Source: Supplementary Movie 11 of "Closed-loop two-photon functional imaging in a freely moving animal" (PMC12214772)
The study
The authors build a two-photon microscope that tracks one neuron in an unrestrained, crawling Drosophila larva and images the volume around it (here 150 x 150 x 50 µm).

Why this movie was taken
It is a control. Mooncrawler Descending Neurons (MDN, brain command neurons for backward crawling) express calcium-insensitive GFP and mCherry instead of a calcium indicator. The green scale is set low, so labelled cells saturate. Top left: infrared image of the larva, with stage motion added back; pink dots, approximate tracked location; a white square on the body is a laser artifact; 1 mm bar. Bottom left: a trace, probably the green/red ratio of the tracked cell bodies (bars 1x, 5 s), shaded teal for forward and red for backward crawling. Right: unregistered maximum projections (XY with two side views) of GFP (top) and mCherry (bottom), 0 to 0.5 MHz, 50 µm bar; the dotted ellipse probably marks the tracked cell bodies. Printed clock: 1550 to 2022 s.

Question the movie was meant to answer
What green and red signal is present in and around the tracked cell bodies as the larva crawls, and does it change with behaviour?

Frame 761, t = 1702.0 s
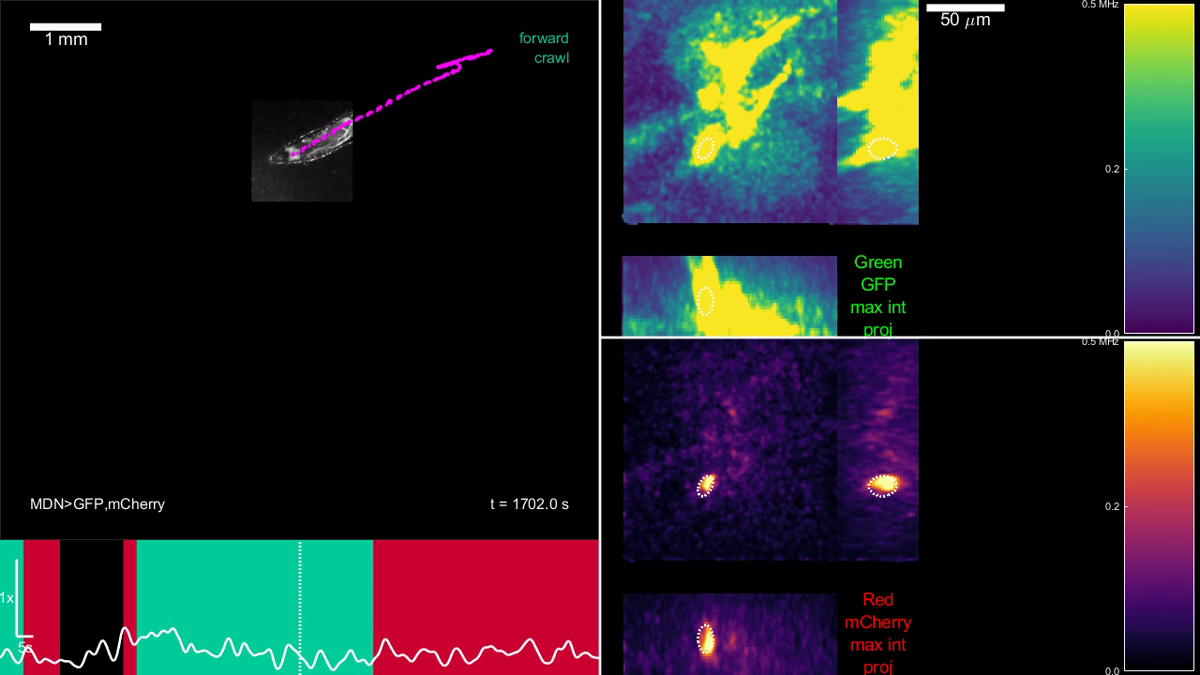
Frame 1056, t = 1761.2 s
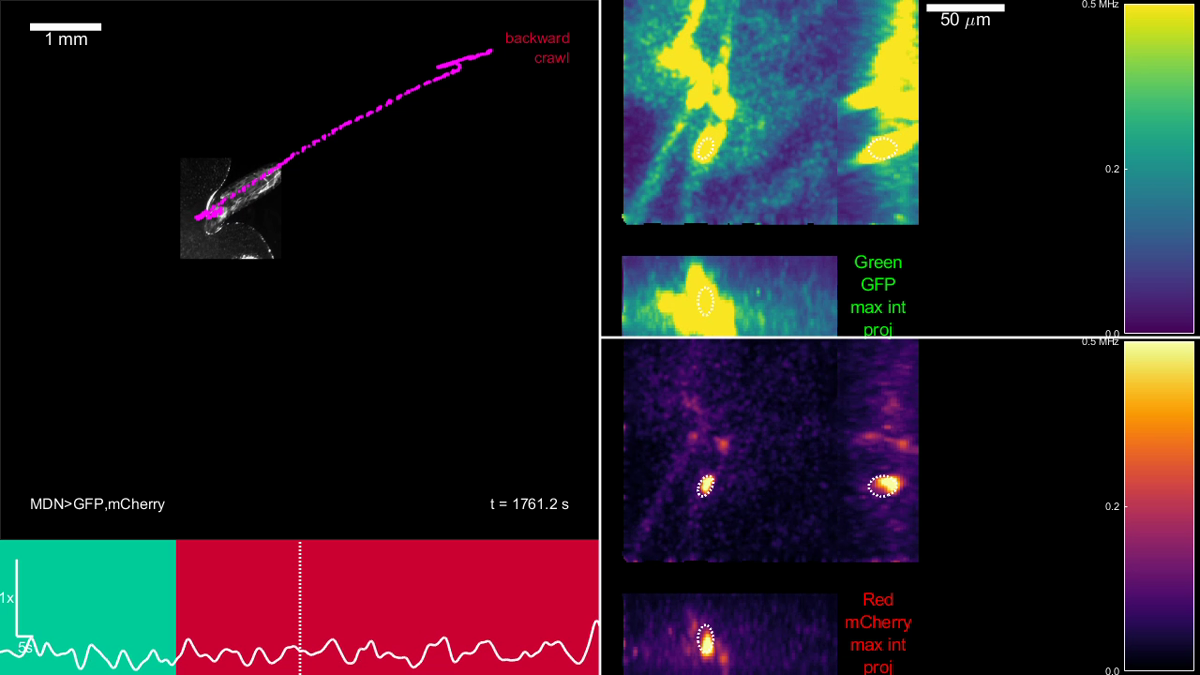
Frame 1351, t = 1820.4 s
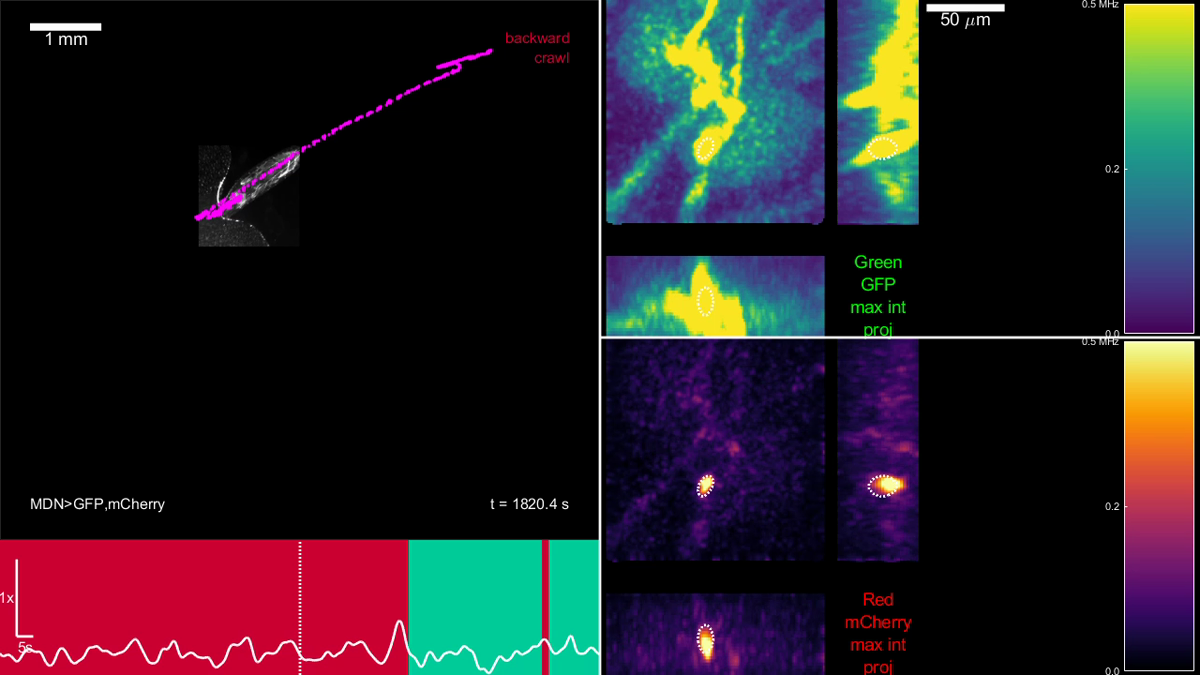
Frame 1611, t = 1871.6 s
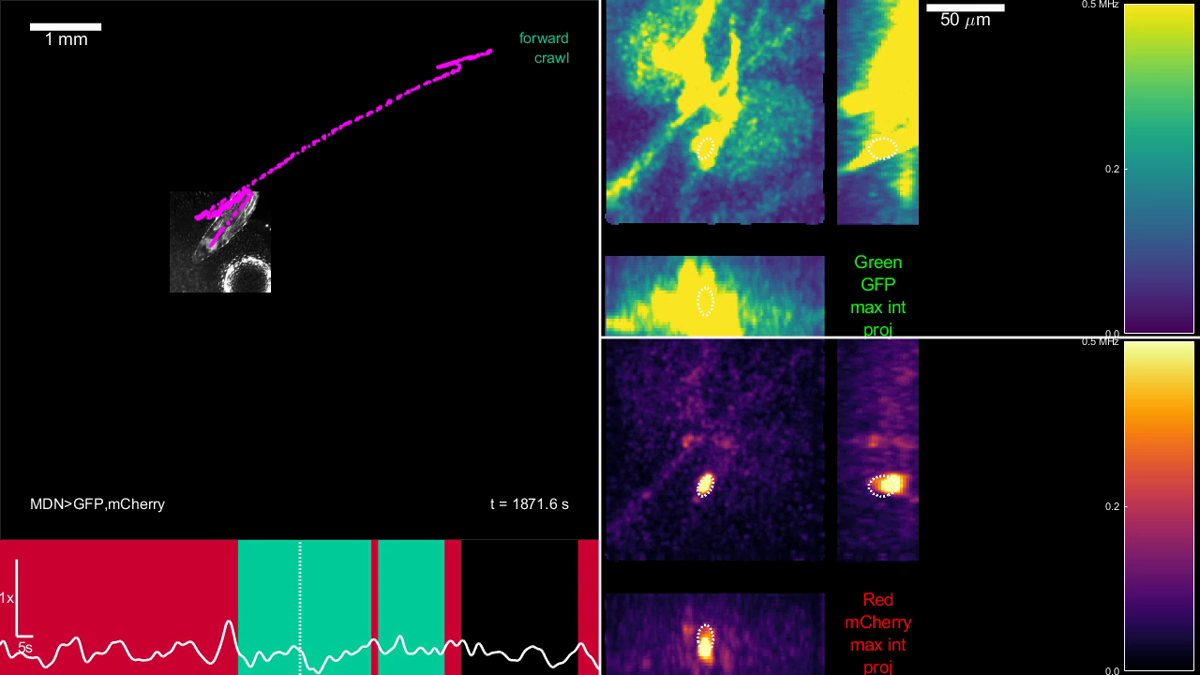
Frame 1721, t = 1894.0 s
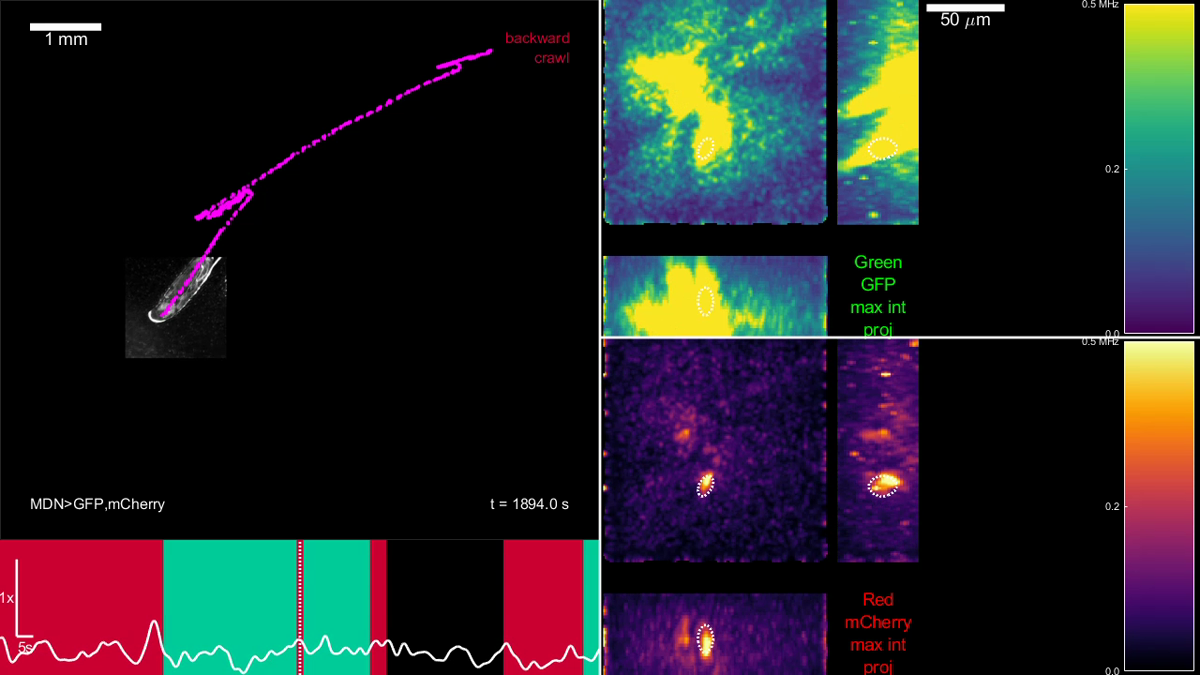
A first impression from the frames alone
A calcium-blind ratio rises with most backward steps and could pass for wave-locked command activity. Seen: the bout from about 1724 to 1853 s has discrete backward steps, and small ratio bumps follow most of them within a few seconds, while the soma's mCherry stays bright and in or near its ellipse. The branches swing on several steps. Known: GFP and mCherry do not sense calcium, and green light is usually scattered more than red in tissue. Inferred: each backward wave may lift or tilt the brain, so depth-dependent colour attenuation or neuropil contamination changes the ratio. A real pH effect is a long shot, because GFP is more acid-sensitive than mCherry. The artifact follows the individual movement, not the behavioural state, so averaging by crawling direction would hide it.

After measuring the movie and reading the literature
Backward steps shift a calcium-blind brain signal
In one control larva whose brain cell carried dyes that cannot sense calcium, the green-to-red ratio rose after 10 of 11 backward steps in one bout, along with small shifts of the cell in depth, so this is more likely a movement artefact than nerve activity.

What could not be tested comes first: the movie gives no raw photon counts and no true tissue depth, and the paper has no second MDN GFP movie. The observation below is measured; its cause is inferred, and both concern one larva and one bout.

The Mooncrawler neurons here carry GFP and mCherry, neither of which senses calcium. Averaged over behaviour the green/red ratio is flat, 1.00 forward and 1.01 backward. Within the bout from 1724 to 1853 s, however, it rises after 10 of 11 discrete backward steps. The average swing is 0.18 against 0.08 for shuffled intervals (p=0.0007), and 0.15 without the very large last bump and its data (p=0.006); a less complete exclusion gave p=0.07. Peak delay is loose, 0.8 to 6.4 s.

In all 11 steps the red cell body also shifts in depth relative to its fixed ellipse, about 1.6 um on average, and red background rises in 10 of 11. Ratio and red background correlate at 0.85. The displayed red soma is flat under a correction shared by both colours, so red from the soma may have dropped. Green and red are excited by separate lasers, a natural suspect. But this is unproven: other signals scale with the ratio at slopes of 0.36-0.56, not one; a noise-based gain estimate disagreed; and depth offset predicts little (R2 0.28). The reader's green-scattering idea has the wrong sign unless the cell gets shallower, and simple neuropil mixing probably does too. So motion is the likely cause, and none of the specific mechanisms is established.

Eleven forward strides show no locking of ratio, depth or background, though smoothing weakens the ratio null. Other backward bouts in this larva yielded only two detectable steps.

In Movie 8, a GCaMP6f larva, the ratio roughly doubles in the first backward bout, with step-locked ripples of about 0.2 there (phase p=0.005; shuffle p=0.09) and none detectable in the second. That plateau far exceeds the artefact, so these data do not challenge the paper's state conclusion. Ripples of that size in that bout cannot be taken as wave-locked command activity without further control.

The paper plots these traces but tests only bout means (Fig. 5). It shows stride-aligned GFP modulation in another line (Fig. S3d) and discusses motion contamination. The nearest earlier study, with one laser, reported no MDN GFP modulation. What is left as new is a single-bout case of a known artefact.

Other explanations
1. Greater depth dims green more than red (first reader). In brain tissue red/green rises with depth, so deeper would lower green/red; works only if the cell becomes optically shallower at each step. Depth in tissue not measurable here. About 15%.
2. Background or neuropil mixed into the soma. For: background rises in 10/11 steps. Against: its displayed green/red (about 0.41/0.1 MHz) seems lower than the soma's (over 5 against over 0.5 MHz), so simple mixing should lower the ratio; both soma values are clipped, so not excluded. About 15%.
3. Extraction error as the soma slips within the ellipse. For: 11/11 depth shifts. Against: green already sits further off centre, so a shift should cut green more and lower the ratio; red moved more than green (2.6 against 1.5 px). About 15%.
4. Green photon-counter saturation (ratio rises when both colours dim). 6.3 ns pulses and rates over 5 MHz imply a few percent by inference; true rates are hidden by clipping. Small on its own.
5. pH. Activity acidifies larval terminals (PMC4282566, abstract only), which would dim GFP, the opposite sign. About 3%.
6. Chance. p=0.0007 and 0.006, against the one p=0.07 variant: unlikely.

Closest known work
Nearest: PMC10303936 (opened, passages), same group, one laser pulse exciting both colours. It reports no modulation of the MDN GFP/mCherry ratio forward or backward, MDN GCaMP7f elevated without modulation, and about 20% GFP ratio fluctuations in A27h. Same: size of control fluctuation. Left as new: a step-locked change in an MDN GFP control, in one bout of one larva, with a matching soma depth shift.
PMC12214772 (source, opened): stride-aligned GFP modulation in another line, forward only.
PMC9518861 (opened, passages): GFP/RFP control worms carry behaviour information through motion artefact. Same principle, different animal and optics.
PMC13540261 (opened, passages): tissue depth biases two-colour ratios; no behaviour.
PMC4282566 (abstract only): activity acidifies larval terminals.

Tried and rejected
Background noise-to-mean ratio as a gauge of display gain: red did not correlate with ratio (-0.08) and green went the opposite way (-0.67), so raw counts could not be recovered and the red-loss idea got no support from it. First trace stitching used a wrong scroll speed, redone in a check. Branch-centroid rotation features: cross-validated R2 0.14, all features together 0.05; that fit transferred to the rest of the movie at r=0.40. Other backward bouts: two steps detected in 1560-1579 s, none in 1617-1629 or 1953-1978 s. Movie 8 forward bouts unusable (clipped trace); its first-bout interval shuffle gave p=0.09 before phase locking gave p=0.005; its ratio followed red background weakly (0.33, then -0.16 in the second bout).

